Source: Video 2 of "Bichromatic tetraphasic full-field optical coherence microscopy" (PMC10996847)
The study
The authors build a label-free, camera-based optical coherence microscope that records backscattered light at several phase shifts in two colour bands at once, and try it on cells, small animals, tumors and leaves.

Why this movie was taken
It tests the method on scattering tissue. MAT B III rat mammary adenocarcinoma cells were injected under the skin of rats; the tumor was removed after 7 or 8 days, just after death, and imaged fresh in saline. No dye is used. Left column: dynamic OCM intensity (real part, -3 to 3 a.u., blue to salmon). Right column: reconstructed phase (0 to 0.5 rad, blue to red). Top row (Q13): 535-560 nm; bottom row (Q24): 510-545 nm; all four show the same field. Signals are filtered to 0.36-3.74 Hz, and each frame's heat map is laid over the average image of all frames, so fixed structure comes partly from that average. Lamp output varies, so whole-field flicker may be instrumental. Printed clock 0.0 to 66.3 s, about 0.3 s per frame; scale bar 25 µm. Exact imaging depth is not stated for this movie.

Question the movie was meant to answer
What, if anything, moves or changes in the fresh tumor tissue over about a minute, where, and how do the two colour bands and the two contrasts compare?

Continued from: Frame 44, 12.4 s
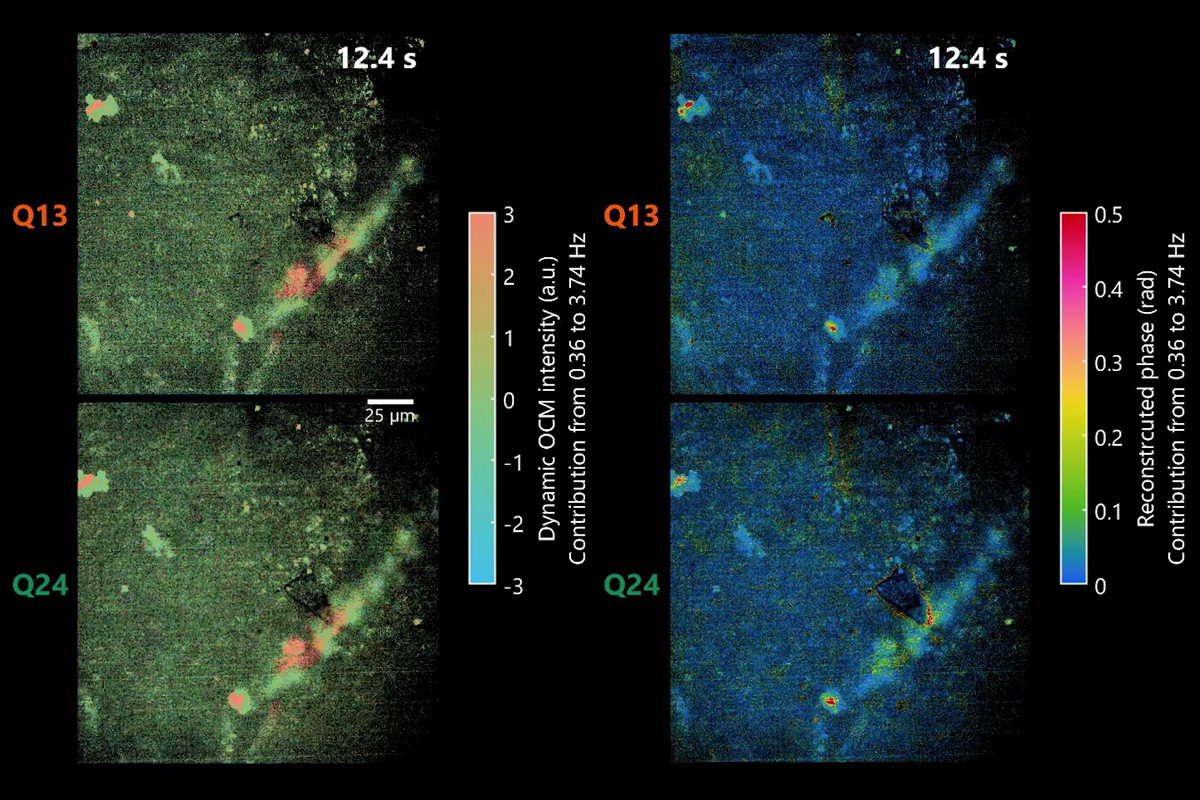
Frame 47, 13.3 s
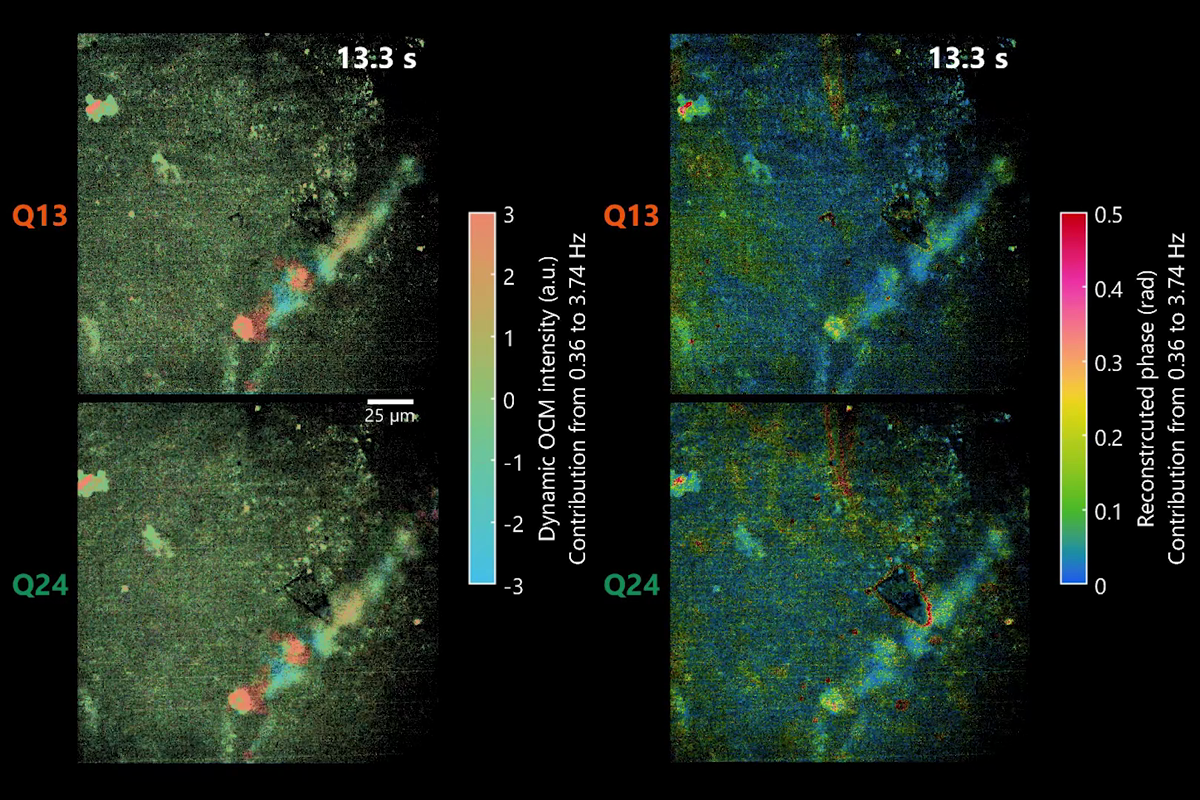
The strand's disturbance now runs on to the fork. In both bands the positive patch beyond the dark gap slides about 30 µm forkward in 0.9 s and reaches the fork body, with a negative segment and a new positive patch behind it. A faint streak in the outer branch meanwhile moves a similar distance away from the fork. Both travel at roughly 35 µm/s, near the earlier 40 µm/s.

The streak had reached its branch around the outside of the lobe, so it does not show passage through the junction. The two together show material moving the same way in and beside the strand. Residual blood cells in a slack vessel, or loose cells and debris carried by a broader current of saline, fit this. A free elastic wave would run far faster, but fringes drifting along a slowly tilting fibre could still mimic transport within the strand.

A modest phase patch follows the same path before the parenchyma's phase rises broadly at 13.3 s, so it is probably local. As it arrives, the fork body's fluctuation spreads beyond its core and the core's phase falls, suggesting contact with the moving material or optical overlap.

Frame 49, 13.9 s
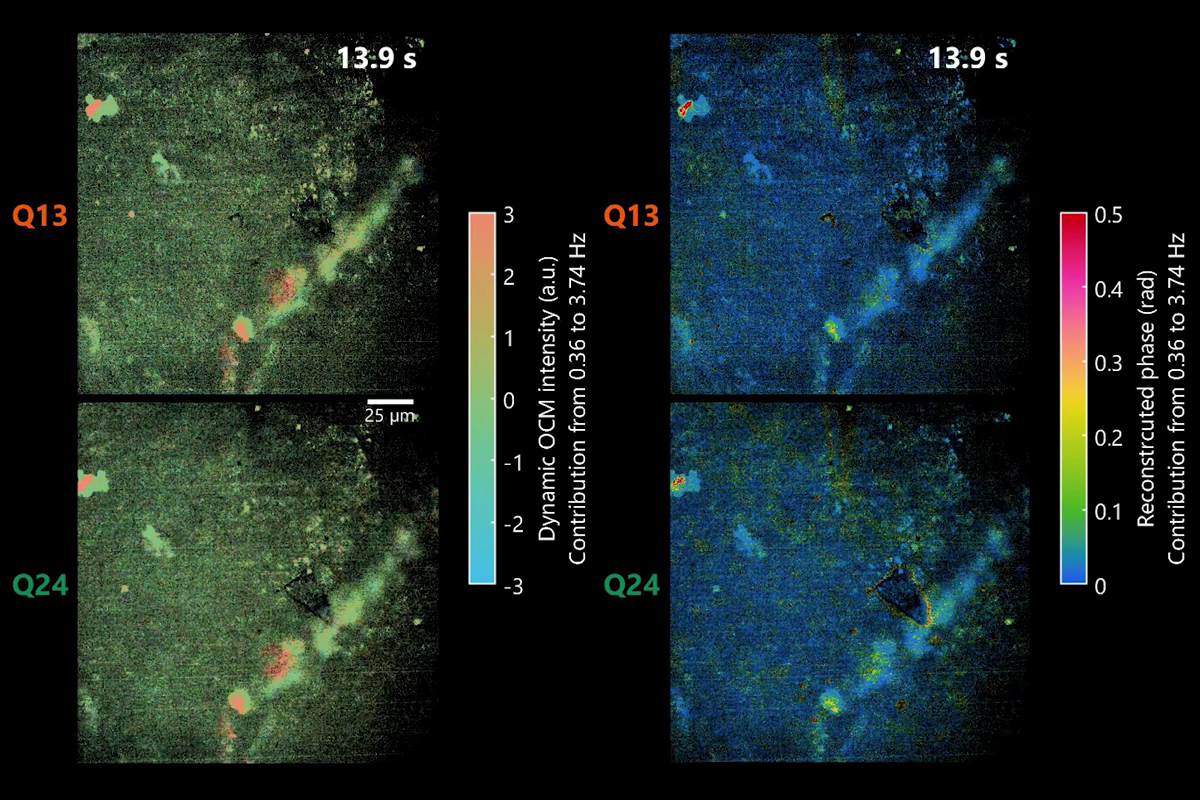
The strand's disturbance now probably passes the junction into the inner branch, the clearest sign so far that material leaves the strand there. The positive signal around the fork body at 13.3 s extends into the branch just below it by 13.6 s. By 13.9 s it lies in that branch in both bands, about 30 µm on, while the fork body shrinks back to its compact core. That body therefore probably stays lodged as material moves past it. Residual blood cells draining through a branched vessel would fit; so would loose cells or debris swept along the surface, since the streak in the other branch arrived from outside the strand.

Behind it, the next positive patch, on the parenchymal flank of the lobe, advances only about 10 µm in 0.6 s, the negative segments disappear and the upper strand quiets. Uneven slowing fits slack, pump-free movement, but also fringes fading on a settling fibre.

The parenchyma's phase falls toward zero, as after earlier bulk shifts, whereas the fork body, the far cluster and the advancing patch retain phase, so their motion is at least partly local.

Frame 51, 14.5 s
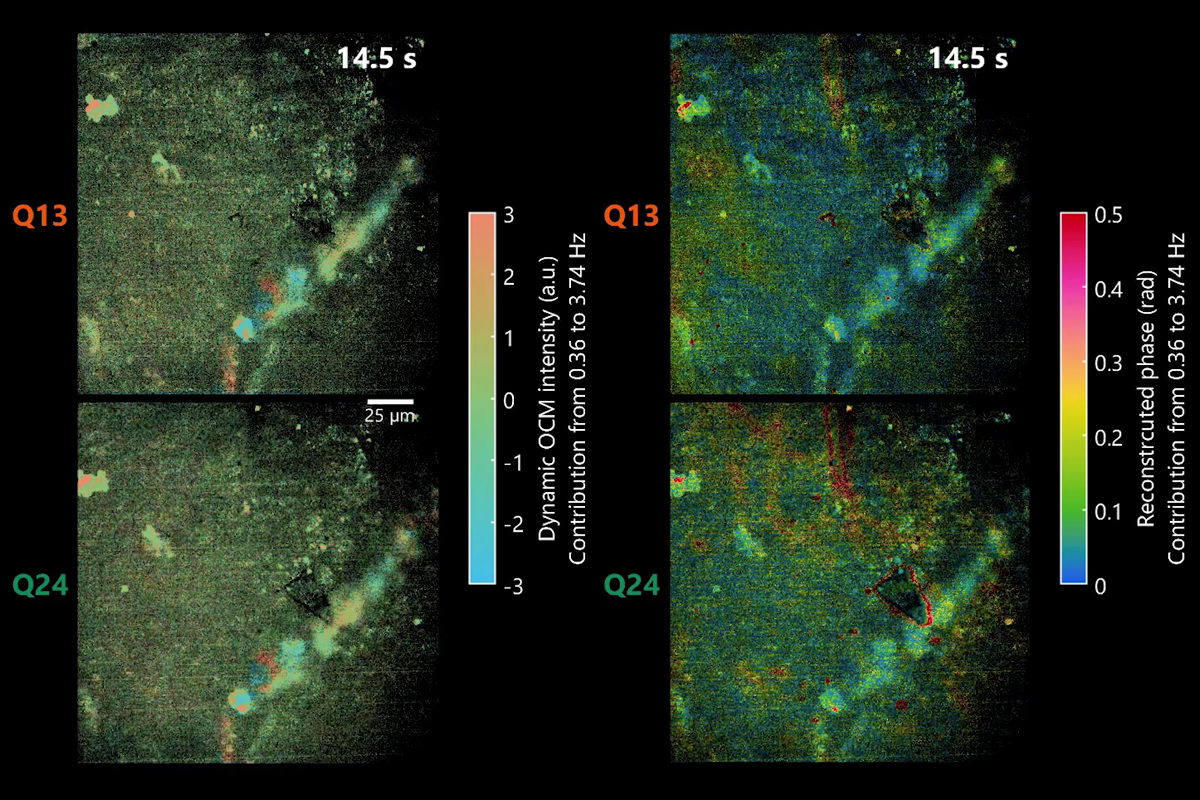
The strand is active again, but this time much of the change looks like sign reversal in place, which weakens the drainage reading slightly. By 14.2 s a negative segment forms in the upper strand, with weak positive signal ahead of it beside the dark gap. By 14.5 s the lobe above the fork turns mostly negative, its positive patch shrinking toward the parenchymal flank, in both bands. Positive signal in the branch moves only slightly farther from the fork. Material may still be creeping forward, but axial flexing of a vessel wall, or of a fibre, could reverse the signs too.

The fork body also flips largely negative without any displacement of its signal, consistent with a lodged cell or debris particle rocking where it sits.

Parenchymal phase begins rising at 14.2 s and climbs broadly, unevenly and more strongly in Q24, while intensity stays near zero. A small tissue shift or drift fits best, and because it overlaps the strand's reversal, it may contribute to that reversal.

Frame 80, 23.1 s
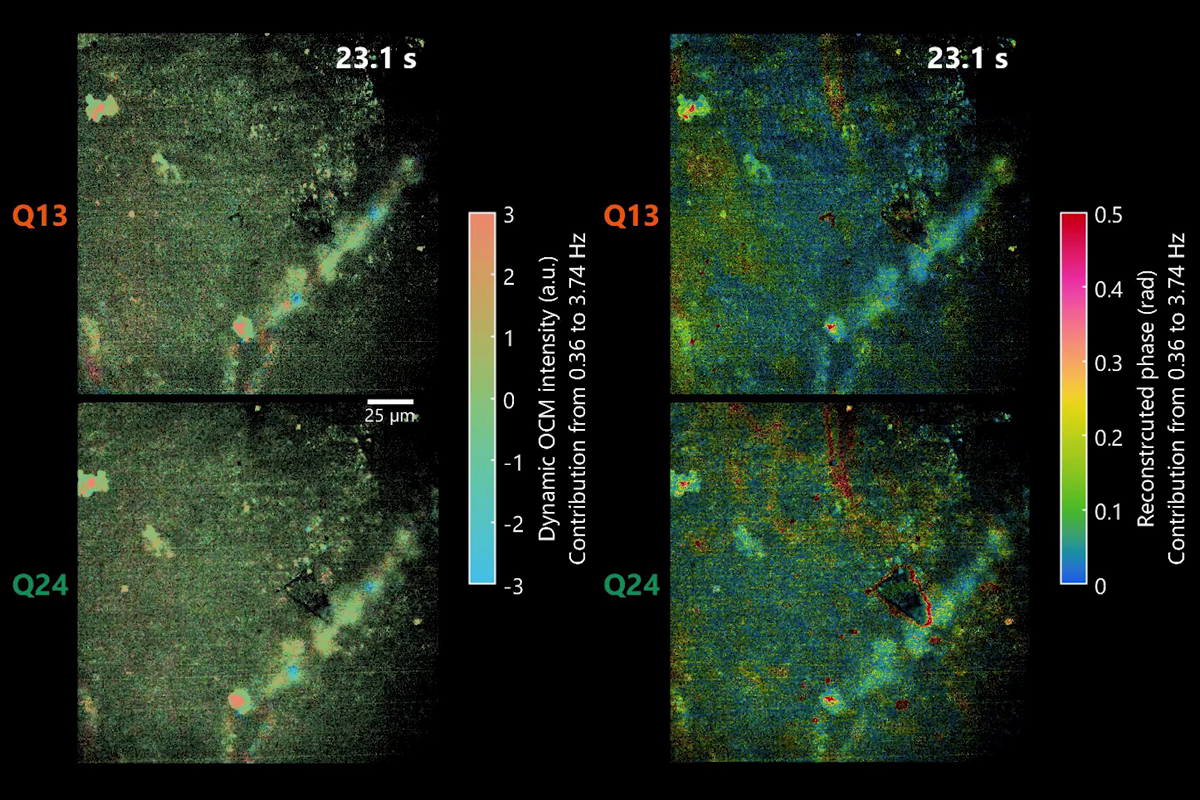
The strand's disturbance first runs backward, then returns as the broadest forkward train so far. From 14.8 to about 16.3 s, faint alternating bands shift away from the fork in both bands at about 25 to 30 µm/s, so movement is not always forkward. Briefly reversed fluid, or a flexing wall, would explain this. From about 17 s strong positive segments with negative ones between them move from the upper strand past the dark gap to the lobe, reaching just above the fork by about 21 s at roughly 15 to 25 µm/s. Positive signal appears in both branches by 20.7 s, and by 23.1 s the strand is mostly quiet.

The positive train is about 20 µm across, nearly twice the static strand's width there, so the moving material is not clearly confined within a narrow vessel. A slug of loose or residual blood cells in draining fluid still fits, with saline flowing along the strand an alternative. Local phase rises along the same path at 18.1 to 18.9 s, before the broad parenchymal rise at 19.5 s, so bulk drift cannot set its course, although the two then overlap.

The fork body keeps a saturated phase core from 18.6 s even against quiet parenchyma, supporting local rocking. Further broad phase peaks at 21.9 and 23.1 s again suggest drift.

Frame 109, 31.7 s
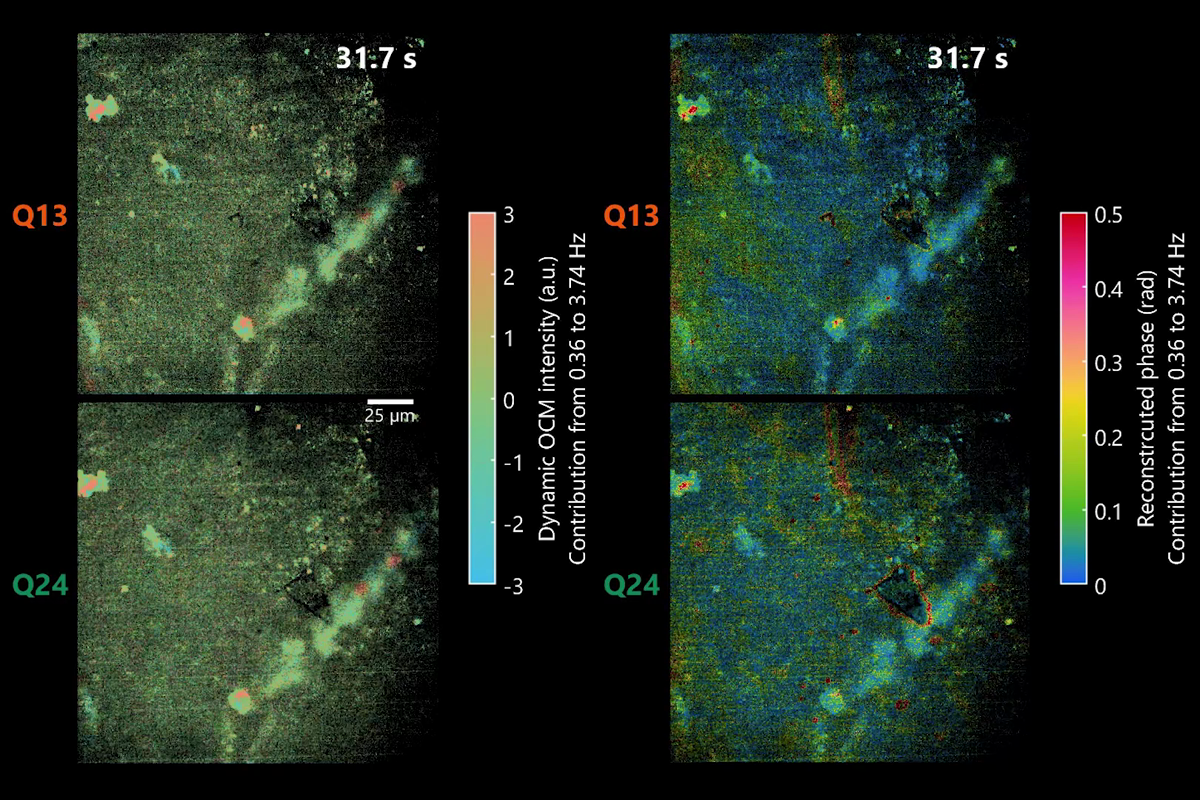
The strand carries several forkward pulses, ending in the clearest full transit so far. A small patch runs from beside the dark gap to above the fork between 23.7 and 25.2 s, and another from the upper half to the lobe between 24.6 and 26.9 s, both at about 35 to 40 µm/s. A stronger patch leaves the far end at 25.8 s, lies beside the dark gap at 27.5 to 28.1 s, in the lobe at 28.7 s and at the fork by 29.3 s, and positive signal is in the inner branch at 29.6 s, in both bands. That is about 125 µm to the fork at 38 µm/s, seen at nearly every step. The strand is then nearly quiet, and two small positive patches appear in its upper half by 31.7 s.

Phase rises in the lobe as the patch arrives, while the parenchyma is near its lowest, so bulk drift cannot easily explain it. Repeated transits in one direction and onward into a branch suit loose or residual blood cells carried in fluid, inside a vessel or along it, better than a flexing fibre.

The fork body keeps a high-phase core in place, as before. The parenchyma's broad phase swings show no local cellular activity.

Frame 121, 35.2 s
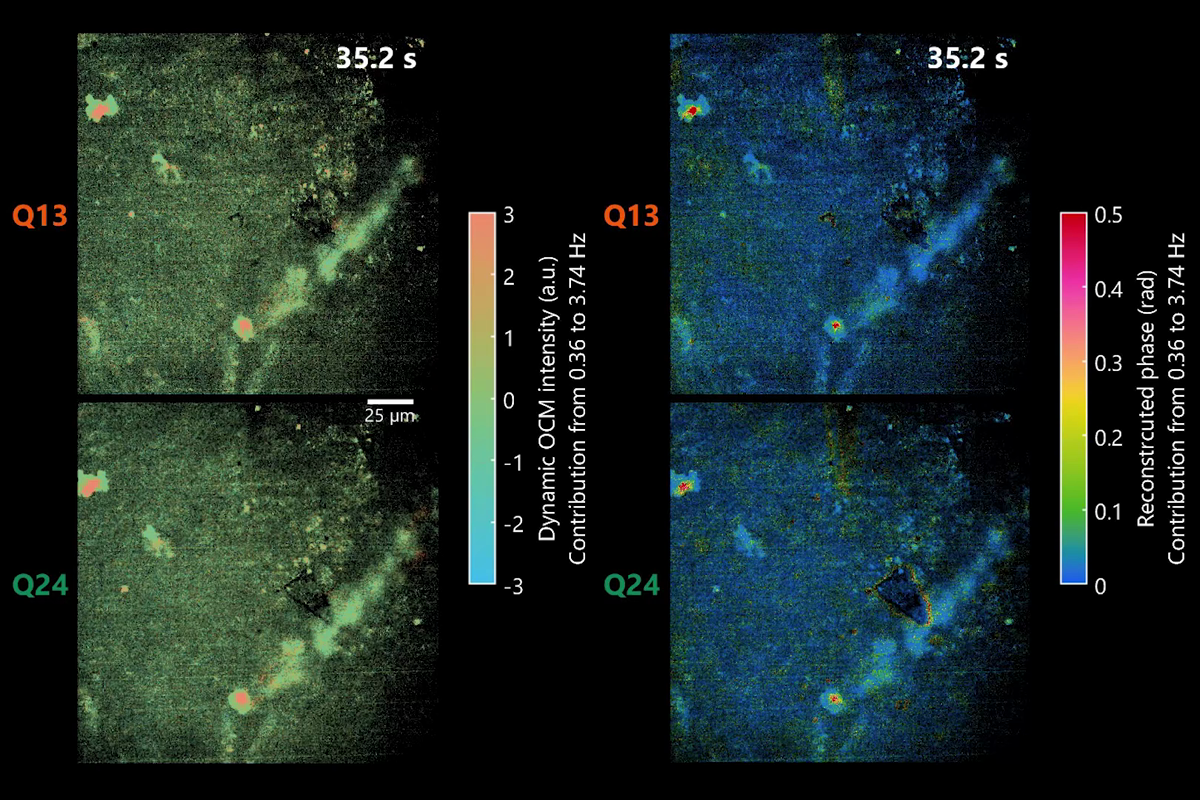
The strand probably carries another pulse of residual blood cells or plasma toward the fork, now in smaller steps than at 23.1 or 31.7 s, so its continuity is easier to trust. In both bands, the two small positive patches in the upper half move forkward by 32.3 s. Positive signal then lies beside the dark gap at 33.4 s, beyond it at 34.0 s, and in the lobe above the fork at 34.6 s. That is roughly 65-90 µm in 2.9 s, or 20-30 µm/s, before the strand nearly falls quiet at 35.2 s. I see no clear passage into a branch, so the pulse may stall or fade above the fork. A tilting fibre still remains possible.

Meanwhile the parenchyma's phase rises and falls repeatedly while the patches keep advancing, so bulk drift or instrument instability alone cannot set their course. Phase in the lobe rises locally as the pulse arrives.

The fork body and far cluster keep high-phase cores in place even in the quiet tissue at 35.2 s, again suggesting local rocking.

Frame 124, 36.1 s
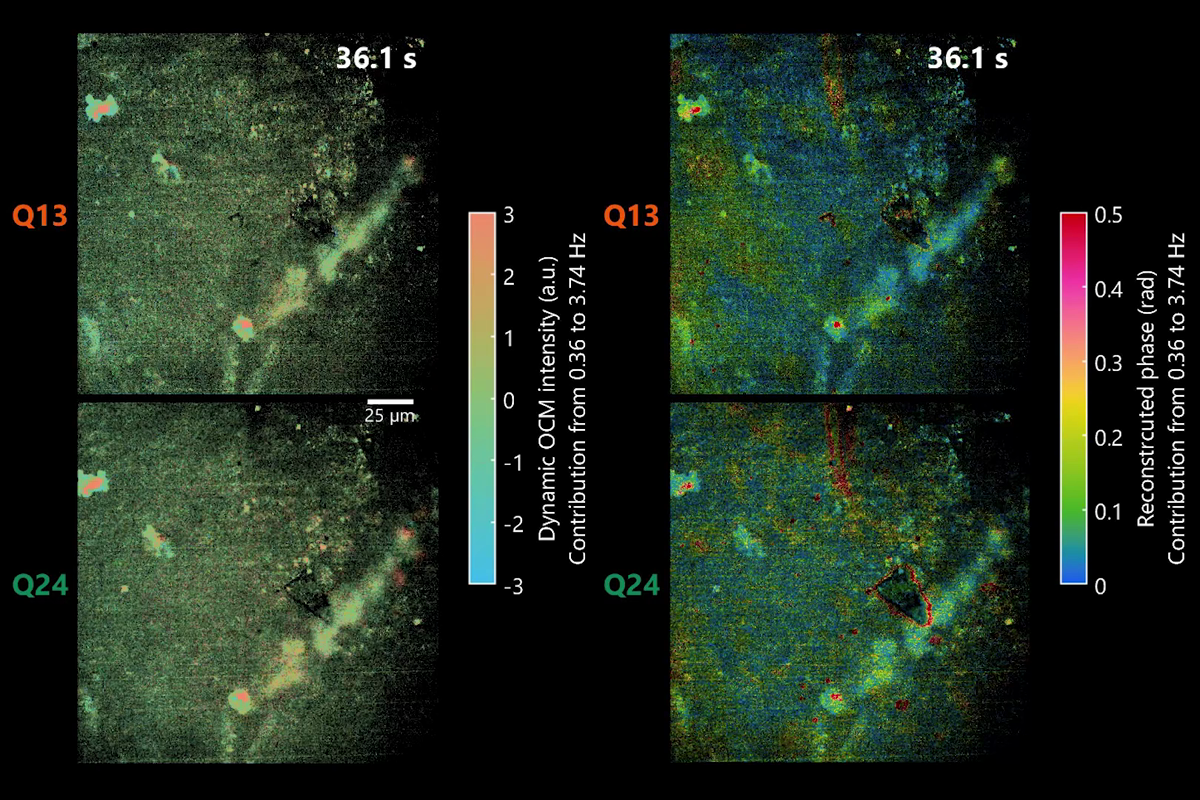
The tissue as a whole probably shifts slightly here, while the strand stays mostly quiet. Parenchymal phase is low through 35.5 s, climbs abruptly across the field by 35.8 s and holds at 36.1 s, most on the side away from the strand in Q13 and more patchily in Q24, with intensity near zero. Separate tumor cells are unlikely to act together within 0.3 s, so displacement or instrument drift fits better. Over the same rise, the far cluster gains a negative fringe and the fork body's positive area shrinks, so part of their fluctuation is probably shared motion rather than local rocking.

In both bands, weak positive signal returns to the lobe above the fork, with no clear passage into a branch. Residual blood cells or plasma may be held up there, as suggested at 35.2 s, but the concurrent shift could produce the same signal. A small positive patch also strengthens at the strand's far end, possibly the start of another pulse; only forward movement in later frames would support that.

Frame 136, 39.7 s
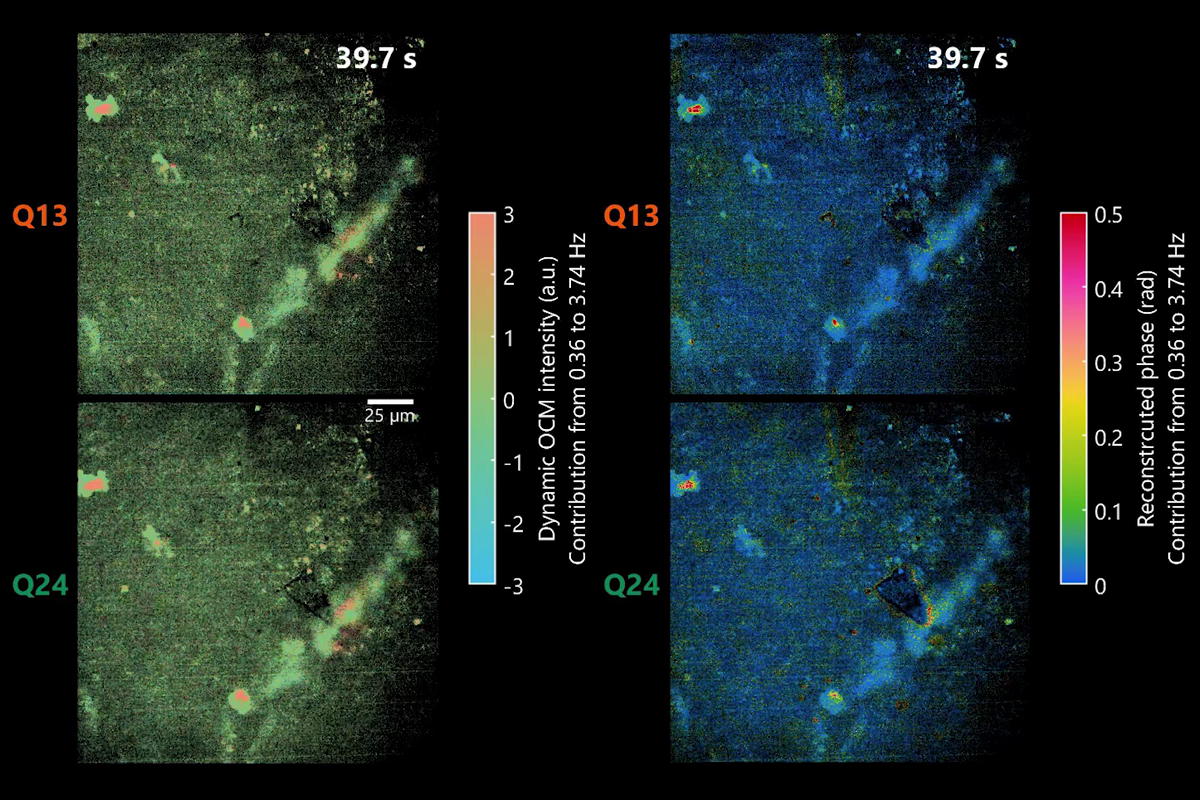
The strand carries another pulse toward the fork, slowly but without stopping. Positive signal at its far end at 36.7 s moves about 10 µm by 37.3 s, lies roughly 30 µm along by 38.2 s, and is beside the dark gap's upper edge, about 53 µm along, by 39.7 s, in both bands. That is close to 20 µm/s, about half the speed of most earlier pulses. The lobe and branches stay near zero.

A second compact patch keeps pace on the strand's outer flank from 38.2 s, advancing nearly 20 µm by 39.7 s. Two roughly cell-sized patches moving side by side, one of them off the strand, suggest separate loose cells or debris carried in the same fluid. Material in a slack vessel could account for the inner one, but not easily for both unless there is a side channel.

The parenchyma's phase falls by 37.3 s, peaks at 38.5 s and collapses by 39.1 s, again suggesting tissue shift or drift. Both patches advance steadily through that rise and collapse, so they are probably local. The lobe's weak signal at 36.1 s fades as parenchymal phase first declines, which weakens my suggestion that material was held there. The fork body and far cluster keep high-phase cores in the quiet tissue, consistent with some local rocking.

